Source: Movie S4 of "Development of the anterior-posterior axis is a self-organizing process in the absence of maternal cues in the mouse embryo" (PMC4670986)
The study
The authors culture mouse embryos outside the mother, in several physical environments, and use reporter lines and lineage labelling to ask how the anterior-posterior axis is set up around implantation and whether maternal tissues are involved.

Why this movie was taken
It is part of the lineage tracing of epiblast cells. The embryo, recovered before implantation (E4.75), carries the Rainbow multicolour reporter and Sox2Cre, which switches epiblast cells and their descendants from default red to another colour; only YFP is shown here (displayed green), so not every epiblast cell need be visible. Left panel: YFP alone. Right panel: the same embryo with YFP merged on bright field. It is a 3D projection, so cells at different depths overlap. Frame interval 30 min; many frames in the file are repeats. No clock or scale bar is visible in the frames supplied. A white line, drawn by the authors in some frames, marks the border between epiblast and visceral endoderm (the outer layer); arrowheads mark a cell they followed.

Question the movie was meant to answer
How do labelled epiblast cells behave, and where do they lie, as the embryo develops in culture without maternal tissue?

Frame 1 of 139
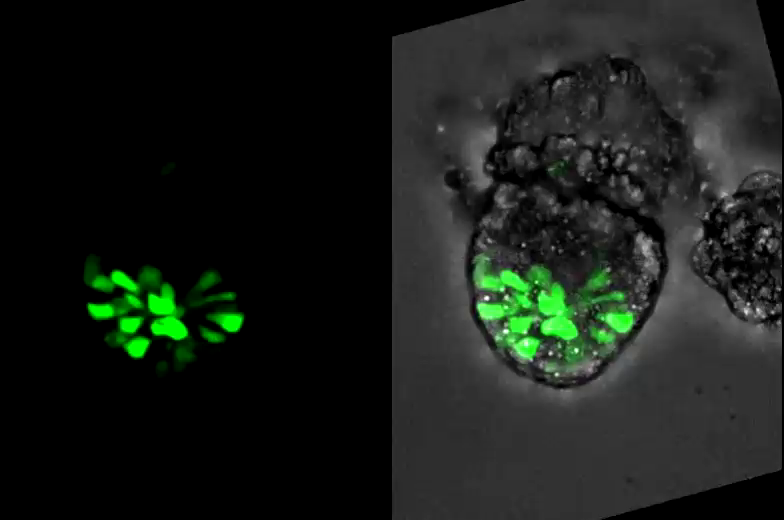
The embryo has organised into an early egg cylinder, with a cup of epiblast at its distal end that will form the fetus. Visceral endoderm wraps the outside, extraembryonic tissue derived from trophectoderm lies proximally, and a basement membrane normally separates epiblast from visceral endoderm. In other work, the anterior-posterior axis is traced to distal visceral endoderm (DVE) cells at the tip, which later shift to the future anterior side. Whether mechanical confinement by the uterus is needed to form them is disputed (confinement is argued for in work reviewed in PMC4216468). Here there is no maternal tissue, and because Sox2Cre marks epiblast descendants permanently, YFP can show whether those cells stay in their layer or enter the visceral endoderm.

The YFP cells are now confined almost entirely to the distal half. Many are elongated wedges, broad toward the outside and tapering toward the middle, as expected of a polarised epithelium arranged around a centre or nascent cavity. The gaps between them probably hold epiblast cells that recombined to other colours. On the flanks their outer ends stop only about 3-4% of the embryo's width short of the surface, so the visceral endoderm must be very thin there, and nearness to the surface alone will be weak evidence of entry into it. A few faint cells lie near the distal tip, but the projection cannot assign them to a layer. The embryo looks more advanced than a blastocyst, so it has probably already developed in culture.

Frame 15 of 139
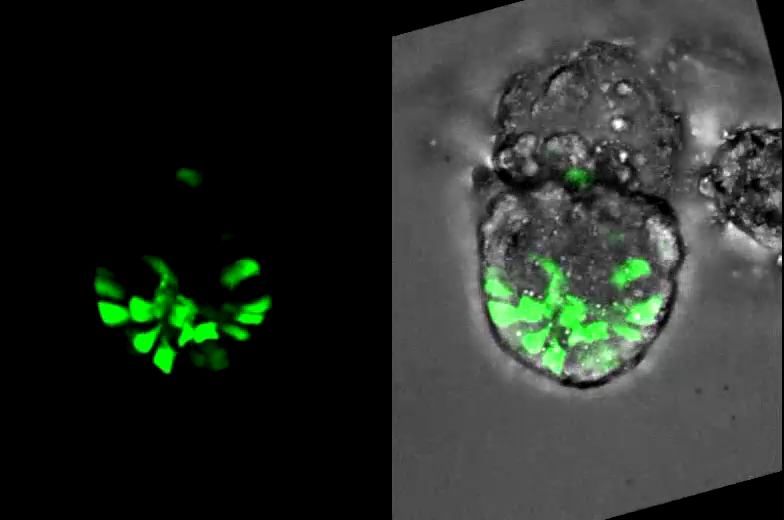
The epiblast cells are rearranging within their layer, and the epiblast is widening slightly while the cylinder barely lengthens. The YFP cells near the middle, a compact cluster before, have spread into an irregular band, and those along the flanks still point inward, several with broad outer ends. This fits an epithelium whose cells keep their basal ends at the periphery while their bodies shift and change shape, perhaps partly through the nuclear movements that accompany division in other pseudostratified epithelia. No division can be followed clearly here.

One labelled cell now sits closer to the distal margin, and a thin curved one reaches proximally from the central group. Neither can be said to have left the epiblast, because the projection hides depth. Most of the outer rim remains unlabelled, so there is no clear entry into visceral endoderm yet.

A separate, faint YFP patch in the proximal extraembryonic region, already present earlier, has become brighter. It may be a rare recombined cell outside the epiblast, or autofluorescence from a dying cell.

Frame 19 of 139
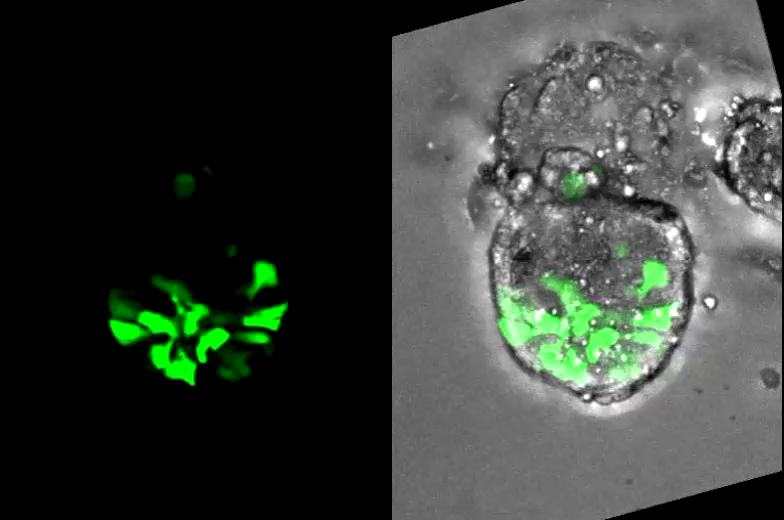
The epiblast cells keep their radial, epithelial order while remodelling their individual shapes. Several YFP cells now taper toward a common point in the middle of the cup, a pattern reminiscent of the rosette that precedes cavity formation in other mouse epiblast studies; no open cavity can be made out here. The high flank cell has changed from an elongated wedge to a broad body with a thin inward tail, probably because its contents shifted toward its outer, basal end while it kept an inner attachment. The lowest bright cell has broadened and slid toward the distal tip, beyond the small drift of the whole embryo, although slight rotation could contribute.

That cell still lies inside the unlabelled rim, so this is no evidence of entry into visceral endoderm, and the faint cells near the tip remain ambiguous.

The proximal YFP patch is now rounder and dimmer, with a small fragment nearby. This favours a dying cell, though it does not prove one.

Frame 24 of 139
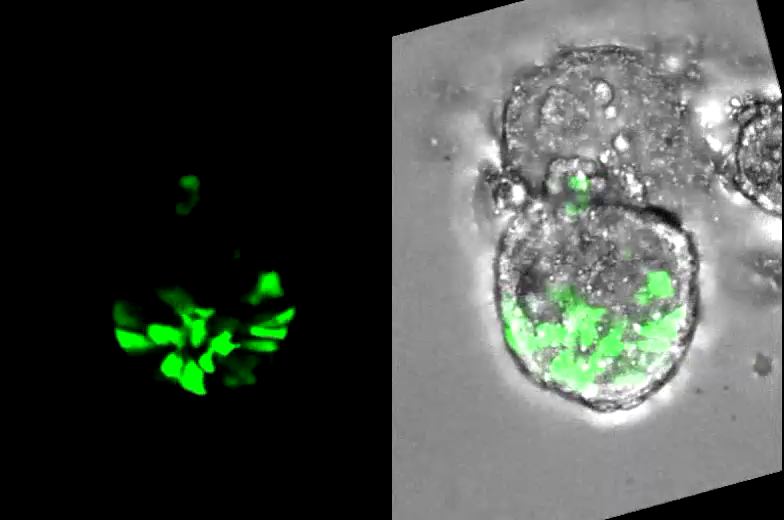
The epiblast keeps its radial architecture while neighbouring cells separate more clearly. On one flank, a broad YFP wedge that was already notched is now two narrow bodies lying side by side, and the bent cell beside the centre has become two lobes joined by a thin neck. Either could be sister cells parting after division, but no rounded mitotic stage is visible, and overlapping cells shifting in depth would look the same. The two most distal bright cells have also drawn apart into smooth wedges. Their inner ends still point toward a small dark central area, which could be unlabelled cells or the start of a cavity.

The lowest cell moved little beyond the drift of the whole embryo, so its earlier slide toward the tip has not clearly continued, and it remains inside the unlabelled rim.

The proximal YFP patch is now a curved body with a brighter cap, among rounded cells at the top of the cylinder. Such reshaping fits a fragmenting cell but also a living one, so the case for death is weaker.

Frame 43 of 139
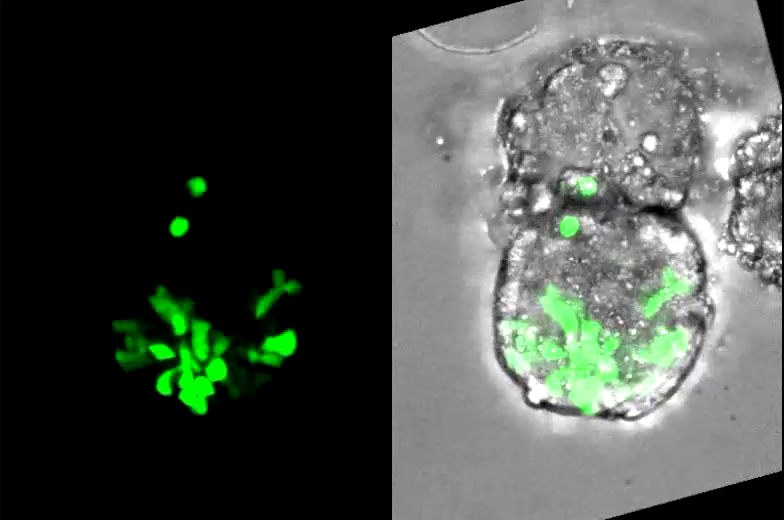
A labelled epiblast cell is pushing toward the embryo's surface at the distal end, making it the first good candidate for entry into visceral endoderm. The lowest YFP cell sends a narrow extension distally, and its tip now reaches almost to the outer contour, across what had been an unlabelled rim. It has moved further than the embryo drifted, but the distal end has also flattened, and the projection could overlay a deeper cell on that rim, so a true crossing is unproven.

Elsewhere, the epiblast cells reshape while staying broadly radial. The high flank cell has thinned and forked at its outer end, perhaps gripping the basal side. The lower flank pair merged again in projection, which weakens the earlier sister-cell reading.

The proximal YFP patch split early into two compact round bodies, one on each side of the constriction, and both then brightened and enlarged, so that their combined YFP rose more than threefold. This could be division or fragmentation, or two cells moving into better view, but the rise argues against simple decay.

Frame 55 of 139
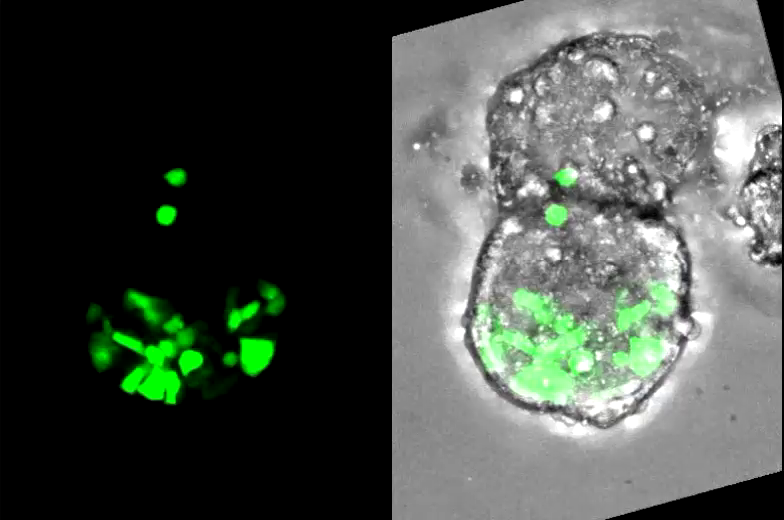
The epiblast cells keep remodelling within their layer, and the candidate for entry into visceral endoderm has not advanced. The lowest YFP cells form a broad, blunt group that moved with the whole embryo, while the unlabelled surface beside them bulged distally, widening the gap to the outer contour. The earlier near-contact therefore probably owed much to the flattened distal end. The bulge is made of clear, thin-walled blisters, and a similar one projects from the flank, so surface cells may be blebbing or loosening rather than the visceral endoderm thickening; no marker identifies DVE here.

The forked high flank cell first swelled at its outer end, then resolved into a rounded inner body and two small bodies near the rim; the inner one has since elongated again. Rounding toward the centre would fit mitosis, which in epithelia occurs apically, but overlapping cells separating is equally possible. The small outer bodies now overlie the bright rim, making them a new candidate for crossing. Below them, a notched cell has filled out into a large wedge.

The two proximal YFP bodies stay bright and equally spaced, so rapid decay looks unlikely.

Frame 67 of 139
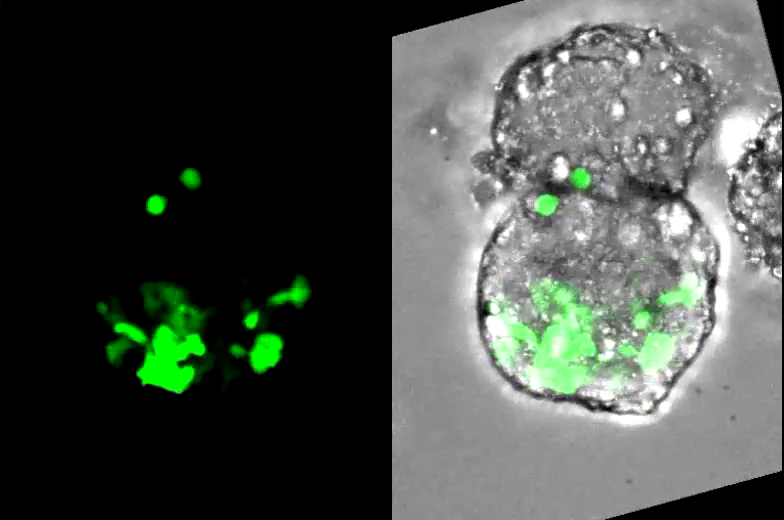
The epiblast cells keep changing shape while the egg cylinder broadens by about 6% with hardly any lengthening, perhaps through proliferation or central fluid, though no clear cavity is visible. The blistered, unlabelled surface at the distal tip first roughens, then flattens and shifts to one side, which could reflect blisters collapsing, visceral endoderm reshaping or tilt of the embryo; without a DVE marker, this is not axis movement.

The high flank bodies briefly join into one strand spanning from near the rim toward the centre, then part into a compact inner body and an outer one with a broad cap and inward tail. This fits a polarised epithelial cell or overlapping neighbours, so my earlier case for its outer pieces crossing the rim is weaker; the cap stays inside the outer contour. The large wedge below loses its flat outer face and rounds up, possibly before mitosis, but no daughters appear.

The central cells pack or overlap into one mass whose distal edge advances no nearer the surface. The proximal YFP pair persists, the more proximal body somewhat dimmer.

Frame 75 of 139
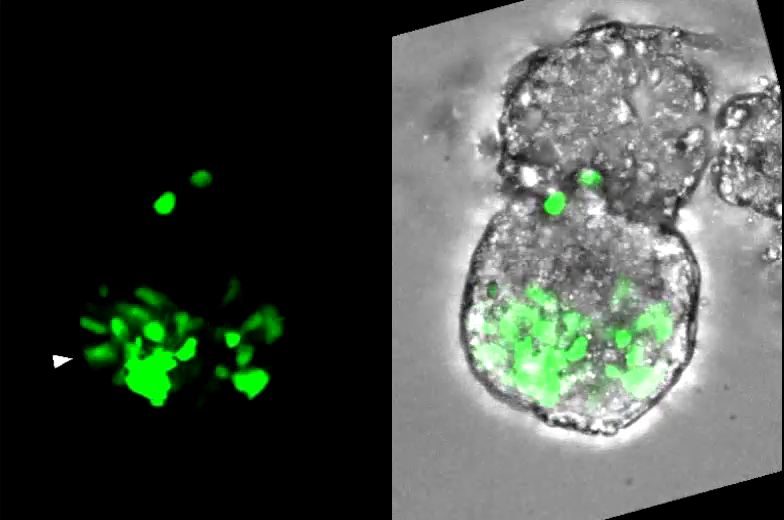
The epiblast is resolving into many more distinct YFP cells, probably through both division and changing overlap, while its half of the embryo lengthens slightly. The hazy patch above the bright central mass separates into several slender or rounded bodies, most still pointing inward, as an epithelium would keep them. On the opposite flank, the large cell that had rounded flattens again, and a small body appears on its inner side. Rounding followed by separation strengthens the case for division, although the unequal sizes also fit a neighbour coming into view.

The authors now mark a faint cell at the outer edge of the epiblast on the flank. It was a wedge behind a brighter cell and is now a compact oval with its long axis pointing outward. Most of its outward shift matches the drift of the whole embryo, and it still lies inside the outer contour, so it is a candidate for entering visceral endoderm rather than a demonstrated crossing. The distal candidate gets no closer to the surface.

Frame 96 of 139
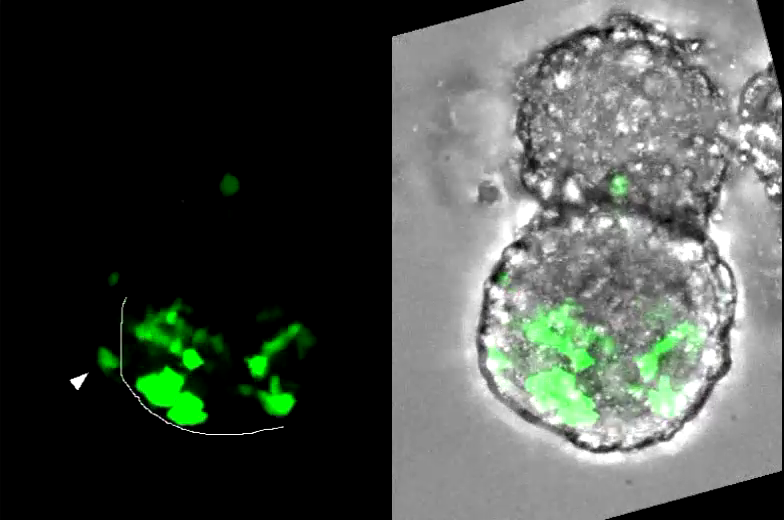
The marked epiblast cell comes to lie on the visceral endoderm side, the movie's best candidate for crossing. First it sits on the inner side of the authors' border, then it straddles it, and finally it lies outside, its inner end just touching the line and its outer end still within the embryo's contour. If each new image is 30 min, this takes about 2 h. The cell's outer end stays close to the surface throughout. Its inner end shortens early, then holds still while the border moves inward from about 4% to 12% of the embryo's width below the surface. That border keeps one drawn shape, repositioned by hand, so its shift alone proves little, but the labelled neighbours just proximal on that flank draw inward too. The cell was therefore probably left near the surface as the epiblast retreated or the outer layer thickened, rather than migrating outward. Crossing would normally require a basement membrane gap, and no membrane is visible here. The cell is on the flank, and nothing marks it as DVE.

A small, faint, compact body higher on the same flank also shifts to the surface, where it overlies a dense dark spot; it could be a dying cell or fragment. The bright distal mass parts into two bodies, through division or less overlap.

Of the proximal pair, the brighter body vanishes between successive images while the other fades. That fits death and lysis, or movement out of the imaged depth.

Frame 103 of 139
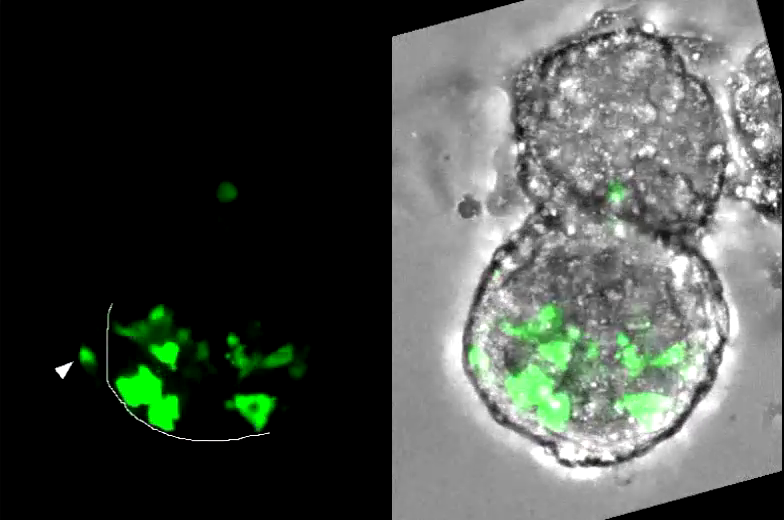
The marked cell now holds its place in the visceral endoderm side, so its position looks stable rather than a brief excursion. The authors' border keeps a steady distance from the surface here, so the widening gap between line and cell comes from the cell itself: its inner end withdraws from about 9% to 5% of the embryo's width below the surface, while its outer end draws slightly nearer the contour. It becomes slimmer and more compact. That could mean it is letting go of the epiblast and fitting into the outer epithelium, but also rounding up before death; position alone does not show a change of fate.

Inside the epiblast, cells on the opposite flank change fastest. The inner end of an elongated cell first gives way to small bright bodies and specks, then to a granular cluster. Fragmentation by apoptosis is the likelier reading, since division should leave two whole cells, but overlap could contribute. The wedge below briefly shows smaller bodies on its inner side, then becomes a triangle around a dark centre, possibly a vacuole or an unlabelled neighbour.

The small body higher on the marked cell's flank nearly disappears from the rim, so it gives little support for a second lasting crossing.

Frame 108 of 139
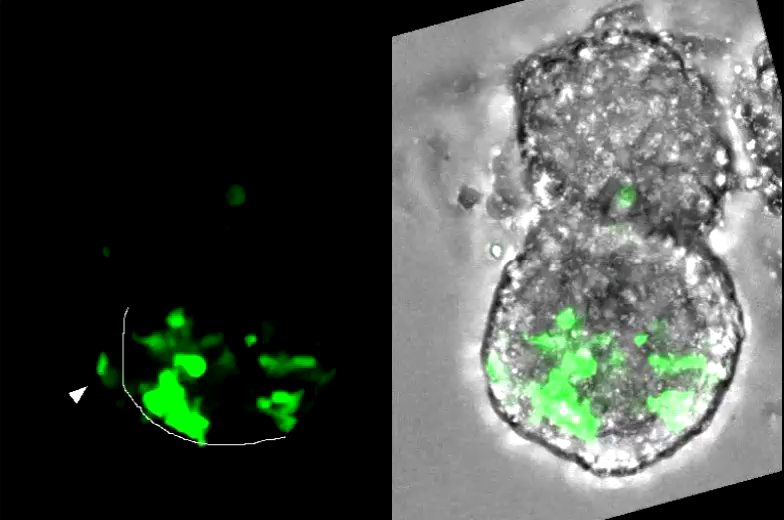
The crossed cell stays in the visceral endoderm side and now looks drawn out along the surface rather than rounding up. It keeps its distance from both the authors' border and the outer contour once embryo drift is allowed for. Its outer part has become a thin, bright sliver, with a dimmer body on its inner, distal side. This could be one cell flattening into the outer epithelium, two daughters, or an overlapping neighbour; its sustained YFP makes death less likely.

Inside, the epiblast cells remodel quickly. The two bright distal bodies join into one slab along the border, and its tip just touches the line, which is too little to call a crossing. On the opposite flank, the granular cluster gives way to one compact round body beside a smooth, bar-like cell. Neighbours may have cleared apoptotic debris, but overlap remains possible. The triangular cell's dark centre opens to one side, so a vacuole now seems less likely.

A small, refractile, faintly YFP-positive body now lies just outside the embryo near its constriction, on the flank where the small compact body had reached the surface and faded. It may be that body, shed as a dying cell or fragment, though it was not followed continuously and could be unrelated debris.

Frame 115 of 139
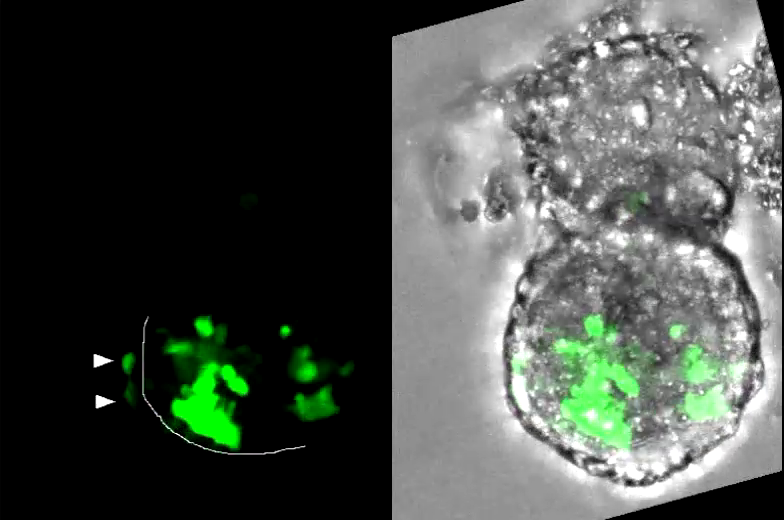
The crossed lineage now appears as two bodies within the visceral endoderm side, strengthening the case that it persists there. The sliver and dimmer inner body of the previous note line up end to end along the surface, stay joined for a while, then separate to a faint link. The authors mark both, and both stay outside the border. Division is plausible, but no mitotic rounding is visible, and their unequal YFP also fits two neighbours moving apart or one long cell seen in pieces.

Inside, a central epiblast cell bends into contact with the distal slab, then parts as a smooth oval. The slab's tip withdraws from the border, so it did not cross. On the opposite flank, the bar-like cell breaks into two bodies that later stack together, while the cell below first rounds, then turns angular, suggesting continued epithelial remodelling.

The remaining proximal YFP body fades almost completely, favouring death or movement out of depth. A rounded, sharply edged compartment becomes more distinct nearby; its contents look granular, so it is more likely cellular than a fluid space.

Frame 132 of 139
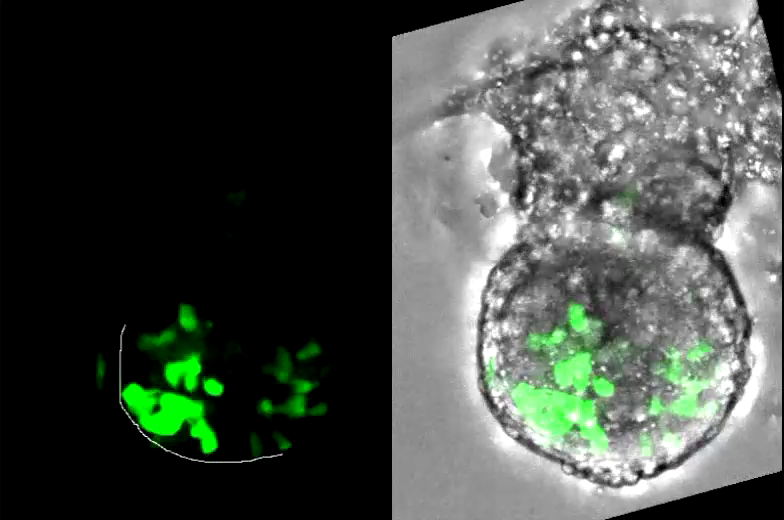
The crossed epiblast lineage stays in the visceral endoderm side, and the layer around it can now be seen. The surface of that flank resolves into a row of rounded outer cells, and the labelled bodies lie within this row, which supports their position independently of the authors' line. Whether there are two cells is less secure. The more distal body disappears, returns on a thin strand linking it to its partner, then separates as a second slim body, until only one spindle lies along the surface. Daughters moving through different depths would fit, as would one long, thin cell seen in pieces; loss of a cell is also possible.

Inside, the distal epiblast group spreads toward that flank until its outer end touches the border, a new candidate for crossing but not a crossing. It also separates from the central cells. On the opposite flank, the large YFP cells give way to several smaller, dimmer bodies, some near the tip, through division, fragmentation or changing overlap.

The egg cylinder broadens by about 7%. The extraembryonic dome's outline becomes indistinct where a neighbouring granular embryo lies against it, while on its other side the margin is drawn out into a tapering process, perhaps trophoblast beginning to spread.

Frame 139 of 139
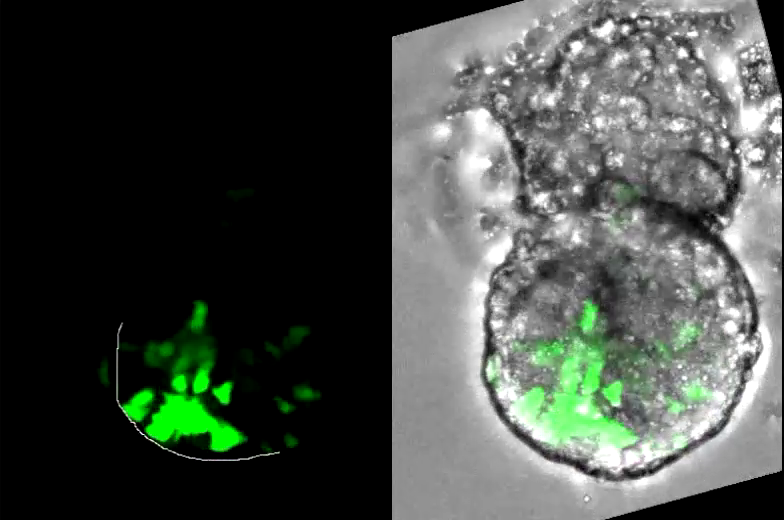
The crossed epiblast lineage ends the movie still in the visceral endoderm side, as one dim, slightly broader body outside the border, among the outer cells and close to the embryo's surface. If the crossing is as it appears, the uterus was not needed for it during this culture, but YFP reports ancestry, so whether the cell became visceral endoderm, or DVE, stays open.

Most labelled epiblast cells remain in their layer and keep remodelling. The distal group's flank end separates as an oval that abuts the border without clearly passing it. Its other end rounds off alone, then rejoins as a broad foot near the border, more like reshaping or overlap than division. A two-lobed central cell resolves into two similar bodies, possibly daughters, though no mitotic stage is visible. Opposite-flank cells become sparser and dimmer, while the total YFP signal hardly changes, so turning of the embryo or changes of depth are at least as likely as loss of cells.

The extraembryonic dome regains a sharp edge where the neighbouring embryo had obscured it, while its opposite margin stays drawn out, as spreading trophoblast would be.

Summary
The embryo grows as two tissues: an epiblast cup, marked in part by YFP, and an unlabelled visceral endoderm around it. Because Sox2Cre labelling is permanent, YFP reports ancestry, not present fate. Times are frame numbers: the file holds only 36 distinct images, so at 30 min each it spans about 17.5 h.

At frame 1 the epiblast cells are wedges pointing inward, and by frame 24 they separate more clearly while staying radial. A distal cell nears the surface at frame 43 but has gone no further by frame 55. Around frame 75 the YFP cells look more numerous, probably through both division and changing overlap. Between frames 79 and 96, over about 2 h, one flank cell comes to lie outside the authors' border. It stays there to the end, about 6 h more: slim along the surface at 108, as two bodies at 115 and one dim body at 139. Most labelled cells remain inside, and the egg cylinder ends about 40% wider, with nearly twice its first projected area.

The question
The movie answers it partly. Labelled epiblast cells mostly stay in their layer and keep reshaping, while at least one appears to relocate to the visceral endoderm side without maternal tissue. Frames 75, 96, 103 and 139 show this best: marked at the epiblast's edge, then outside the border to the end. By frames 127-139 the outer layer is visible as a row of cells, and the labelled body lies within it. If this is a true crossing, the uterus was not needed for it.

The movie does not show that the cell became visceral endoderm or DVE, nor that it helps set the axis. It is one cell in one embryo, on the flank, in a projection. The border is one drawn shape moved from image to image, and labelled cells touched the outer rim on the flanks from the start, so the moment of crossing is uncertain. Whether the cell divided is unresolved.

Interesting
First, the cell seems to have been left behind rather than to have migrated. Between frames 79 and 87 its labelled neighbours drew inward while its outer end stayed near the surface, and only by 103 did its inner end also withdraw, from about 9% to 5% of the embryo's width below the surface. This could mean late loss of its inner attachment, with a local basement membrane gap. Confidence is moderate in the pattern and low in the cause. Imaging single optical sections with membrane and laminin markers would test it.

Second, the labelled epiblast becomes lopsided. One flank holds about 43% of the YFP signal at frame 24, 28% at 99 and 6% at 139, yet the total hardly changes from 115 on as the other side holds or gains. That fits turning or a shift of cells at least as well as death, despite possible fragmentation at 103; saturated signal limits the comparison. Confidence in the pattern is moderate, in any cause low. A caspase reporter, whole-volume cell counts and further embryos would help.

Third, YFP bodies appear proximally, far from the epiblast: two that brighten by frame 43 and persist to 87, of which one vanishes within one image step and the other is almost gone by 115. They could be rare recombined extraembryonic cells or dying cells. A small compact body on the marked flank also reaches the surface at 96, and a similar one lies outside the embryo at 108, so some labelled material may be shed. Confidence is low. Cre-negative controls for autofluorescence, with death and trophectoderm markers, would separate these.

